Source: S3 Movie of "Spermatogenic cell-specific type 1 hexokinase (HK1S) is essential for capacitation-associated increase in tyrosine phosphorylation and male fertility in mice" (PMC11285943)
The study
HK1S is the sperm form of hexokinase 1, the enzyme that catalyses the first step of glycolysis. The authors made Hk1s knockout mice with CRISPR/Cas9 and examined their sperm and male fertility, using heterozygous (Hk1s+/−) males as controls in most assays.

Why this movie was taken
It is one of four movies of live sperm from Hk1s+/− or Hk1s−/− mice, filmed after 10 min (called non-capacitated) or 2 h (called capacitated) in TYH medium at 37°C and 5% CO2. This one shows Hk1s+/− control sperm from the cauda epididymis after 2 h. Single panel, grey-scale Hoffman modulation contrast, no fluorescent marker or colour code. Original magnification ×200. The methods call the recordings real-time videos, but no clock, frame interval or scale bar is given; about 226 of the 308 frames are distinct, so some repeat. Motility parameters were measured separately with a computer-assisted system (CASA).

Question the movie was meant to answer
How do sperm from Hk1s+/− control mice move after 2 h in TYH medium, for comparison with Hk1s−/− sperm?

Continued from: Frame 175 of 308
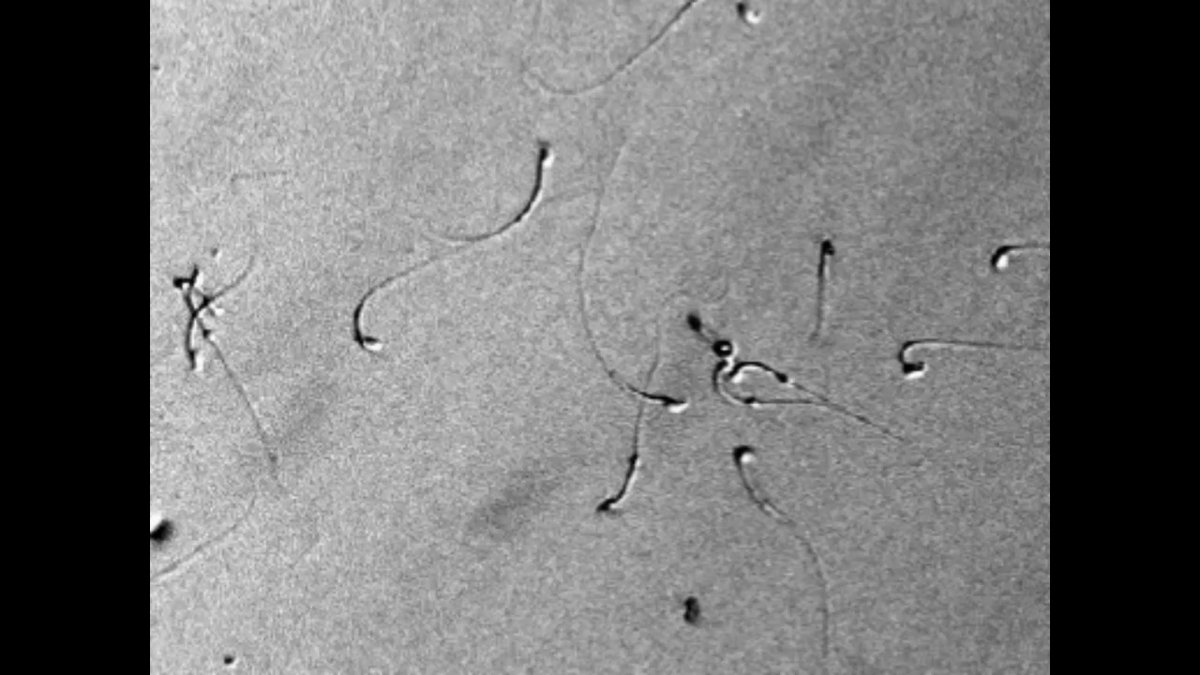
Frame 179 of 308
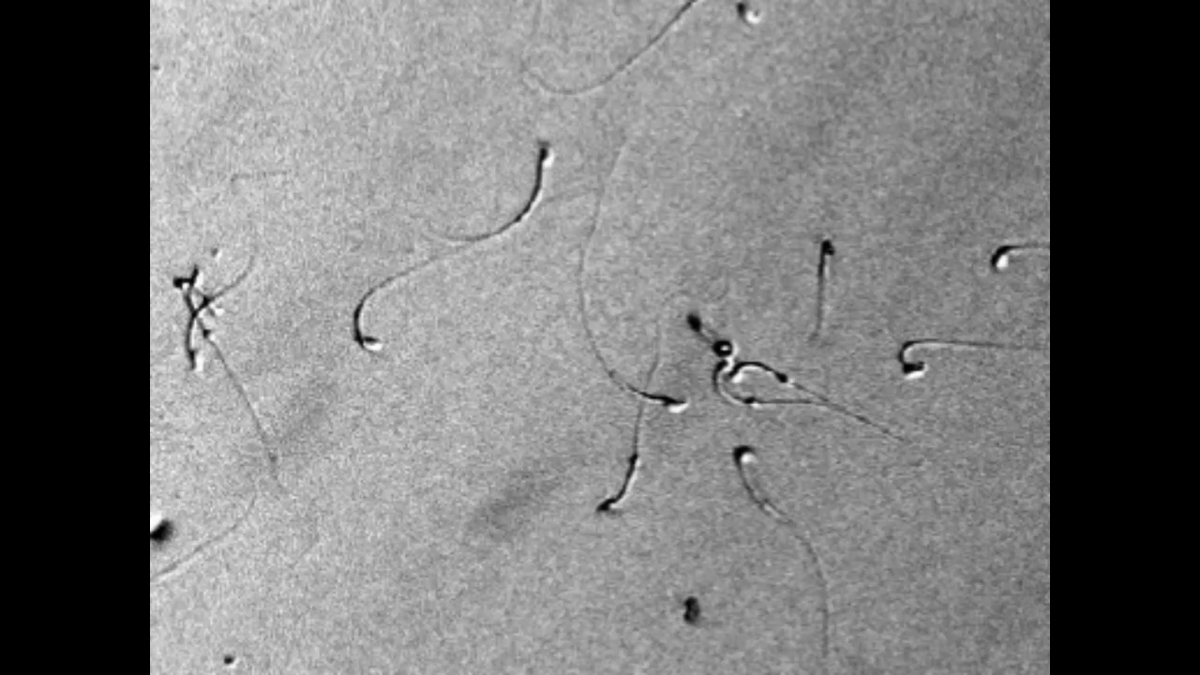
These control sperm show no visible change: every head, hook and flagellar bump stays where it was, including the deep curls of the slow cell left of centre and the sperm at the right edge, and even the thin distal tails keep their curves. As in the earlier held stretch, cells caught at unrelated phases of their beats would not all stop together, so this is almost certainly one repeated image rather than a loss of ATP, dynein inhibition or rigor.

The interval therefore cannot show whether the clustered heads at the left edge, or the two bent sperm beside the round body, are attached: cells that merely cross would look equally fixed. Nor does it test whether the slow cell is anchored, or add evidence on hyperactivation. Those questions need the next real movement, when attached cells should shift together and crossing cells should part.

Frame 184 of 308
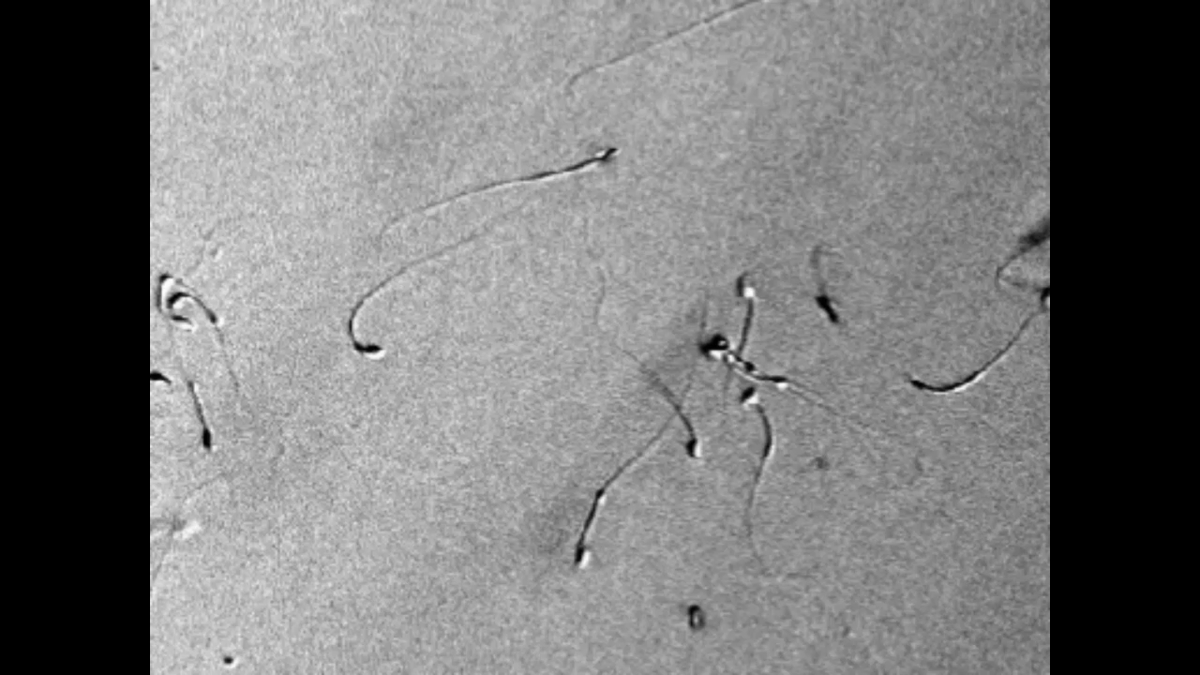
These control sperm are beating again, and the new movement tests which contacts were real. At the left edge, one sperm swims head-first out of the cluster and now lies clear of the folded cell, which keeps its tight curl; I was too ready to doubt brief contact there, at least for this pair. At the round body, the third sperm first curls around it and then straightens, with its head swung well clear on the far side. The joined pair instead keeps its head ends together against the body, its midpieces now nearly overlapping with their bumps close. Its contact has therefore outlasted a change that freed its neighbour, which favours attachment or entanglement over crossing. Another sperm's head arrives from below.

The right-hand sperm opens its hook, straightens and bends shallowly the other way with little head travel, so dynein activity alternated or the cell rolled. The bump-bearing sperm below the round body and the lowest sperm both advance. The slow cell left of centre keeps nearly the same hook at both real image changes. Its anterior flagellum may be held in a bend, perhaps by calcium, or sampled at similar phases.

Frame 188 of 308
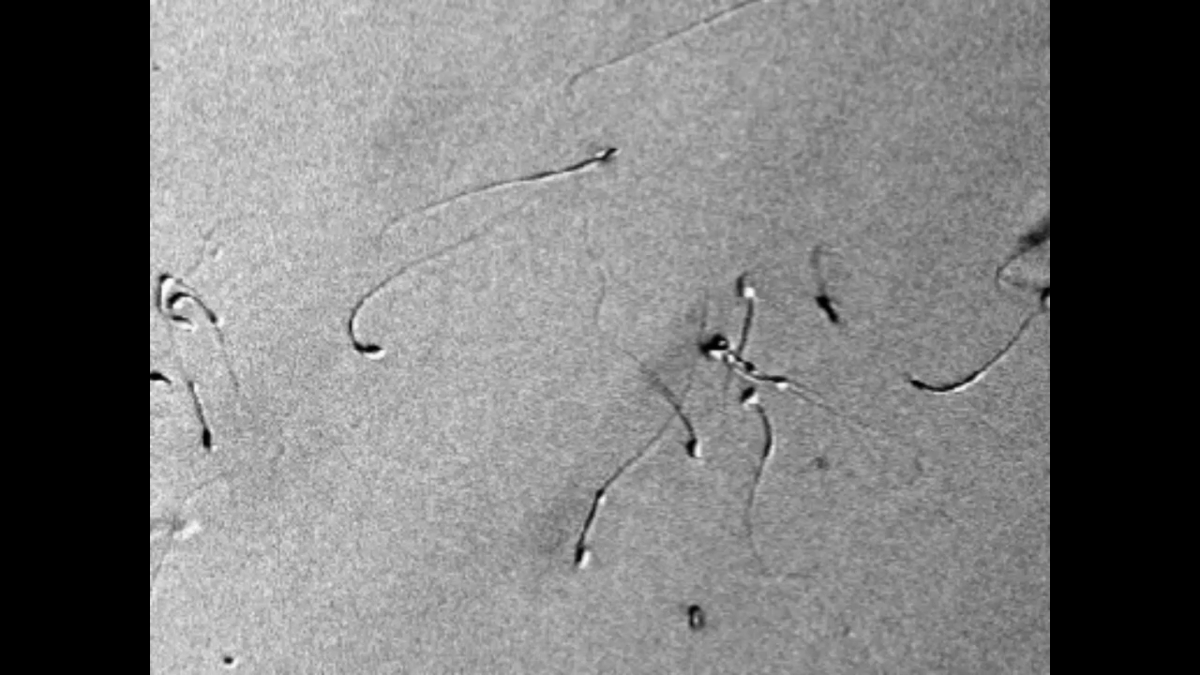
These control sperm show no visible change. Every head, flagellar bump and curve stays in place, from the shallow bend of the right-hand sperm to the hook of the slow cell left of centre and the tight curl in the left-edge group. Free-swimming cells at unrelated beat phases would not all stop together, so this is again almost certainly one repeated image, not a loss of ATP or dynein activity.

The unchanged hook of the slow cell therefore adds no support for a calcium-held bend: that idea rests on only a few truly separate moments, and a regular beat sampled near the same phase would look identical. Likewise, the joined pair and the sperm merely passing the round body look equally fixed, so a held image cannot test either contact. The interval says nothing new about hyperactivation or glycolytic energy supply.

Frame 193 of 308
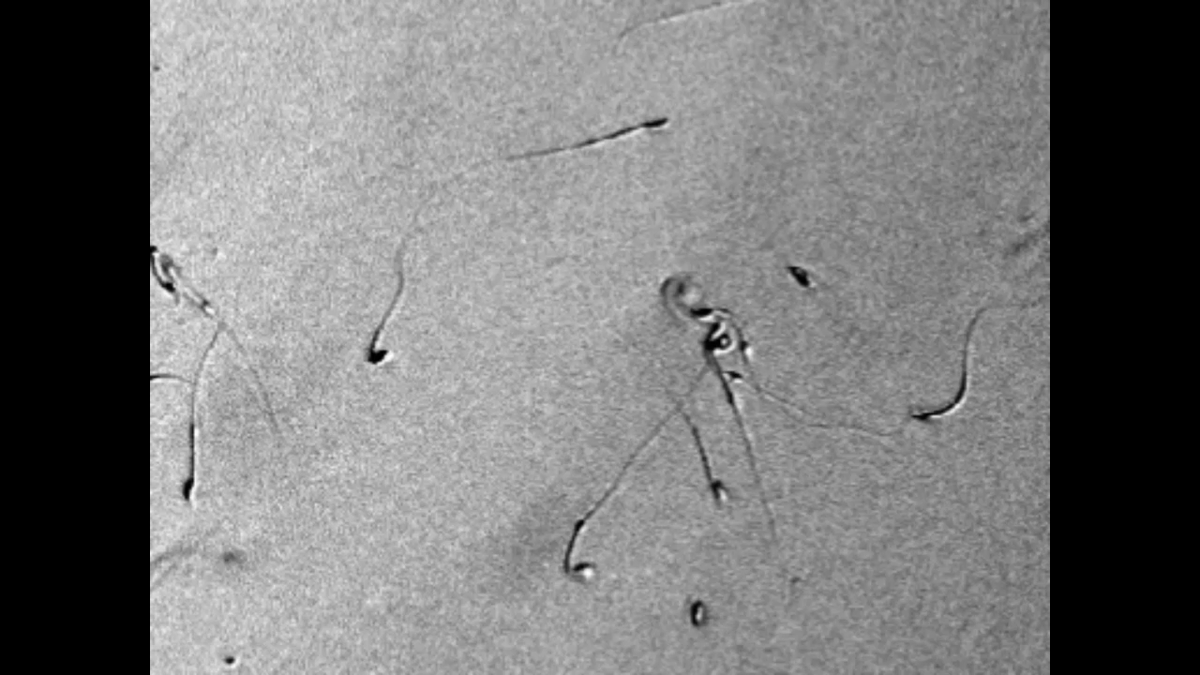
These control sperm complete two real changes of beat phase on either side of another held image, and the slow cell left of centre gives the clearest result. Its hook survives the first change, then opens into a gently curved anterior flagellum while its head stays almost in place. This weakens my suggestion of a calcium-held bend: its dynein still drives bending and recovery, but with little thrust or with partial anchoring.

The lowest sperm goes from nearly straight to a sharp J behind its head, and its flagellar bump moves forward, so that beat yields travel. The upper-centre sperm also advances. The right-hand sperm hooks and partly reopens with little progress.

At the left edge, the folded cell moves bend-first one way while a straight sperm swims off the other, favouring crossing over adhesion. At the round body, the joined pair now straddles it: two midpieces, each with its own bump, arc down either side while the head ends stay close together. The sperm from below reaches the body too, and the third sperm's head end blurs and curls beyond it, probably beating out of the focal plane. The pair's contact has lasted through yet another geometry, though adhesion and entanglement still look alike.

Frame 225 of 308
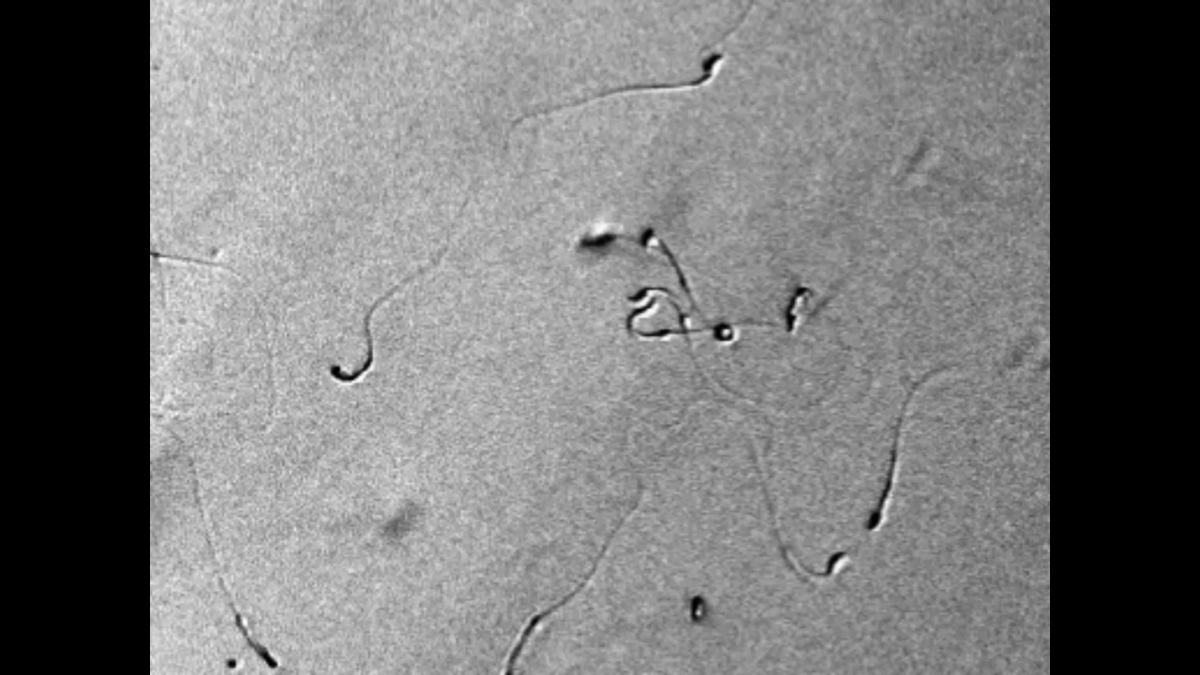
These control sperm turn several successive beats into real dispersal between held images. Near the round body, one sperm swims out below and hooks as it goes, while another swims head-first away above. A blurred cell also moves off, out of the focal plane. The crowd has pushed the body aside: it now sits about two-thirds of its diameter from where it had stayed until the sperm reached it.

The joined pair stays together, moving past the body with its head ends still meeting while its midpieces change curvature. The sperm that merely touched here have left, so the pair's contact is of a different kind; head-to-head attachment is likely, though entanglement could look similar.

The slow cell left of centre straightens, then hooks toward the opposite side and gains some ground. This argues against a permanently fixed bend or anchor; alternating dynein activity or cell rolling could produce the reversal. The lowest, upper-centre and right-hand sperm advance clearly, and the left-edge group separates, favouring crossing there. ATP supply evidently still supports vigorous swimming, but bends on both sides do not establish hyperactivation.

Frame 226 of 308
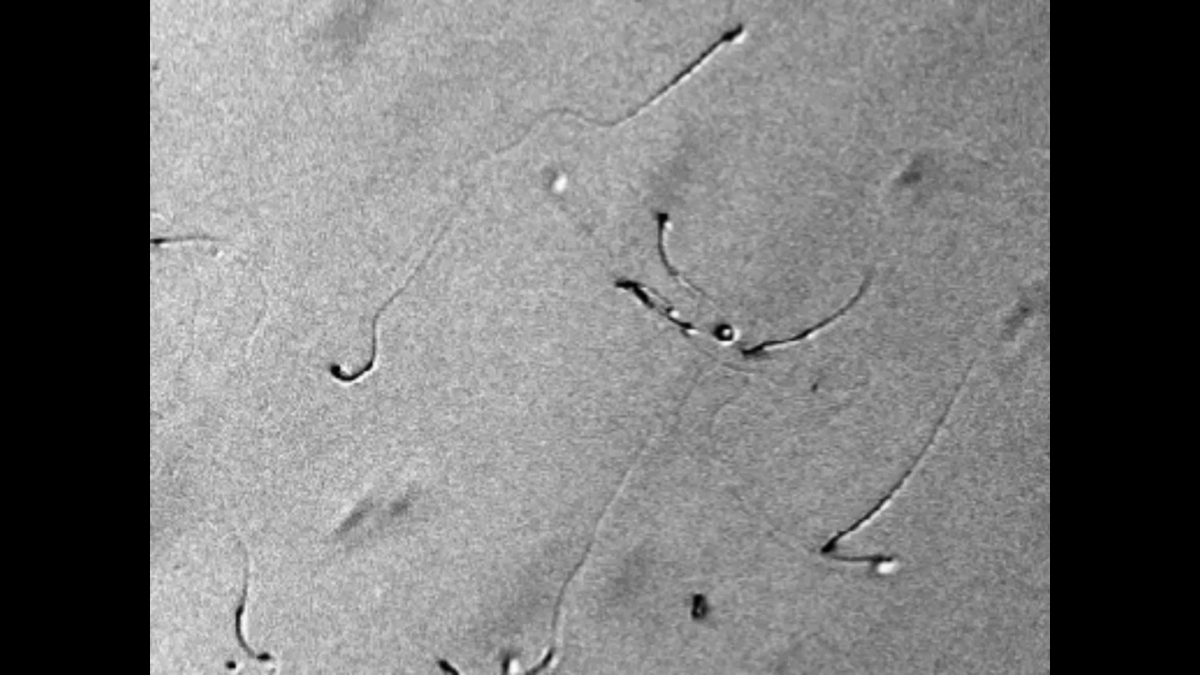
These control sperm are beating again, and the two bent cells beside the round body give the most telling result. Their anterior segments swing from an open, two-armed loop into nearly parallel lines, with their head ends still together and their bumps now close. Contact that survives such a large change favours head-to-head attachment more strongly, although entanglement is not excluded.

Just beyond the body, a tightly curled anterior segment appears to unroll into a broad arc, its head end swinging close to the body, so its curl was probably a beat phase rather than a fixed fold. At lower right, one sperm opens its hook as its neighbour swims head-first onto its anterior flagellum; this could be simple crossing.

The slow cell left of centre keeps its hook and gains no ground while its more distal flagellum straightens, so bending is still active there. The lower-left sperm also curves with little travel, showing again that dynein-driven bending and net propulsion are separable.

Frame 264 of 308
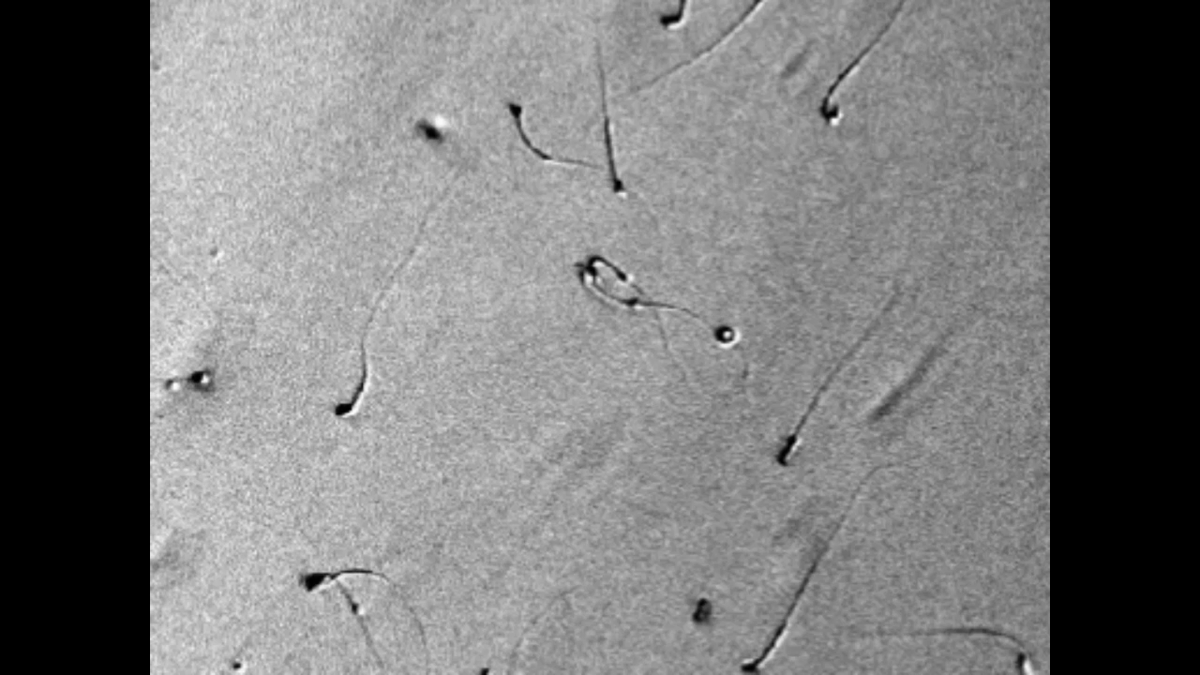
These control sperm keep swimming through several beats, and this longer stretch separates lasting contacts from passing ones. The two bent sperm shift together away from the round body, their head ends still joined while the loop between their midpieces opens, tightens and reopens. This strengthens head-to-head attachment, and holding by the body at the heads is now unlikely. One flagellum still reaches the body, so its tail could be snagged.

By contrast, the sperm beyond the body hooks, curls into a U and then swims clear, nearly straight, so its contact was transient. The crossing pair at lower right also parts as both heads advance. At lower left, two anterior segments now meet head-on with separate tails, perhaps another pair or a crossing.

The slow cell does something its neighbours do not: through several different images, while they beat and travel, its head stays on one spot and its anterior flagellum keeps the same hook, with only the distal tail shifting. It then opens, hooks to the other side and returns, gaining modest ground. A brief tether or a temporarily held bend would explain this; mouse sperm tether to surfaces and release in other work (PMC4354980). Sampling at one beat phase is less likely, because its shape varied from image to image before and afterwards. Energy supply supports continued beating, but sustained hyperactivation remains unproven.

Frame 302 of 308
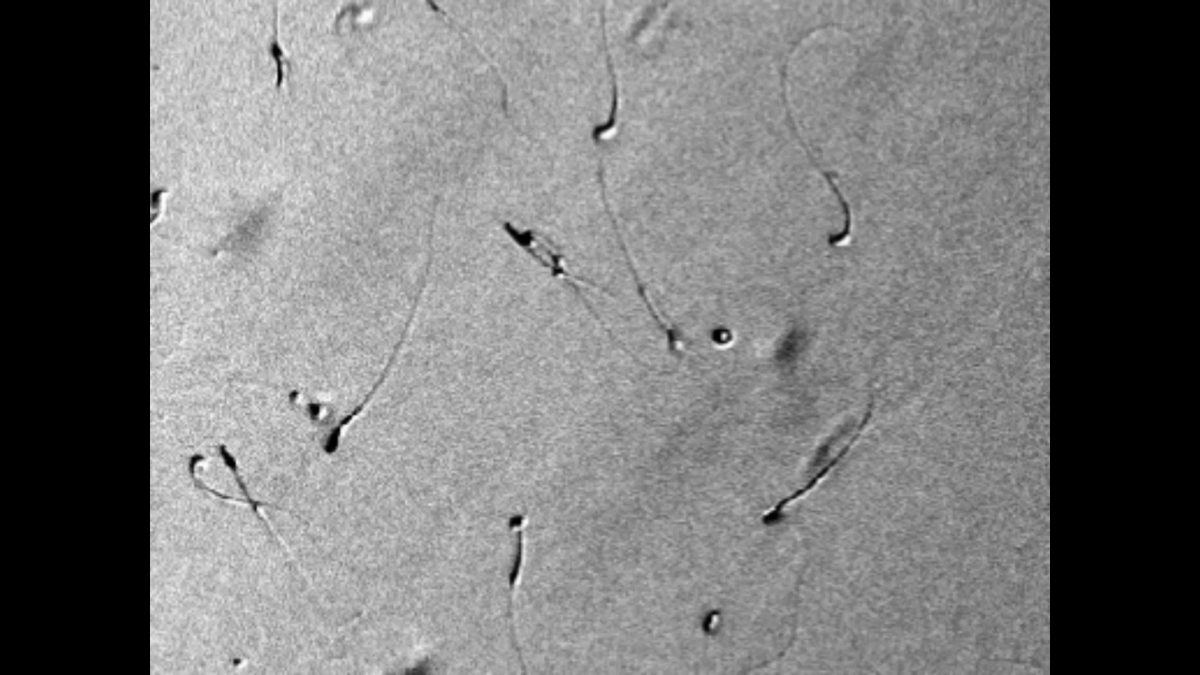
These control sperm are still beating and gaining ground, and the two close pairs now behave differently. The pair near the round body slowly moves away with its head ends together, even as the loop between the midpieces opens and collapses into near-parallel lines; neither flagellum now reaches the body. Snagging therefore cannot be what holds the heads together, and adhesion is likelier.

The lower-left pair, which I thought might be joined head-on, instead advances in the same direction with its heads clearly apart and its anterior flagella crossing. Loose tail entanglement or hydrodynamic coupling could keep them together.

A sperm from above swims past the first pair to the body without being caught, while another enters from below head-first. The right-hand sperm bends deeply to both sides but advances little, and the slow cell likewise reverses its hook with modest gain. Dynein is thus still being fuelled, while thrust varies with waveform; bends on both sides could reflect cell rolling and do not settle hyperactivation.

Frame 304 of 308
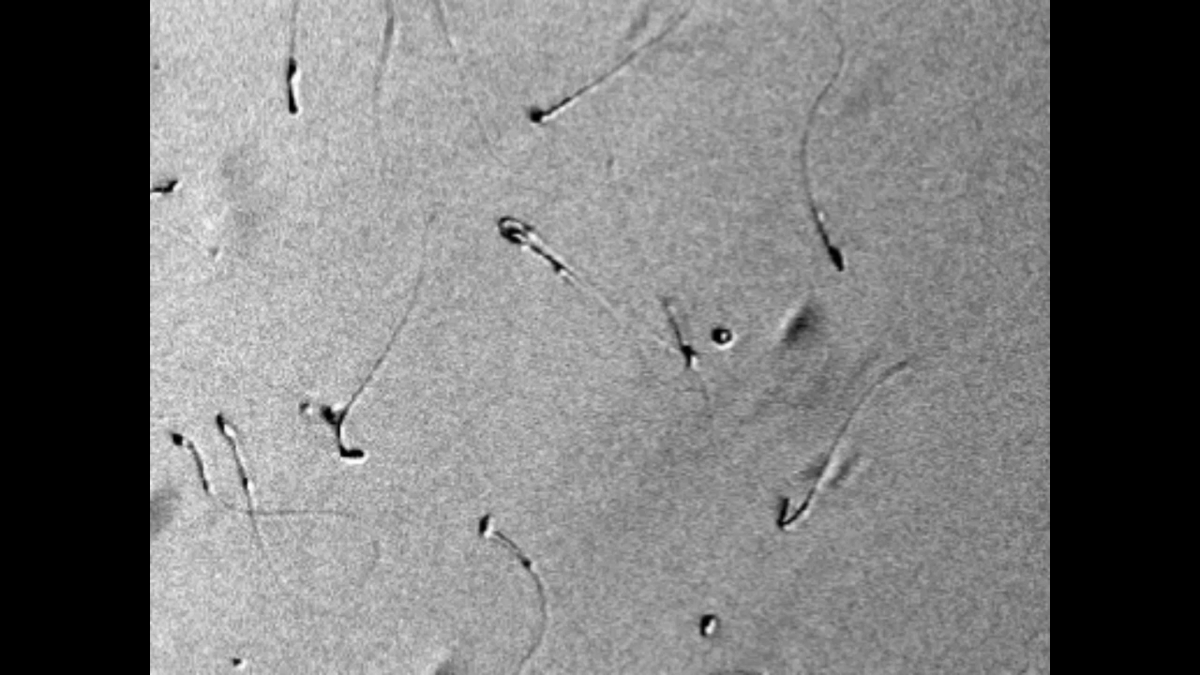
These control sperm make one real change of beat phase after a held image, and the same dynein-driven bending gives travel in some cells but mostly head swing in others. The upper-right sperm opens its hook and moves ahead nearly straight, and the upper-left sperm also advances. The right-hand sperm instead folds sharply behind its head with little progress, while the slow cell left of centre throws its head into an L-shaped bend beside a small two-part profile, probably a sperm tilted out of the focal plane. These deep bends resemble hyperactivation, but one phase cannot show a sustained pattern.

At lower left, the hooked partner straightens and both heads advance side by side; their contact now lies only along the principal pieces, favouring crossing or loose entanglement over head adhesion. The central pair keeps its heads together as one anterior segment curls tightly around the other end, so entanglement may contribute to that union, and I should not treat adhesion as settled.

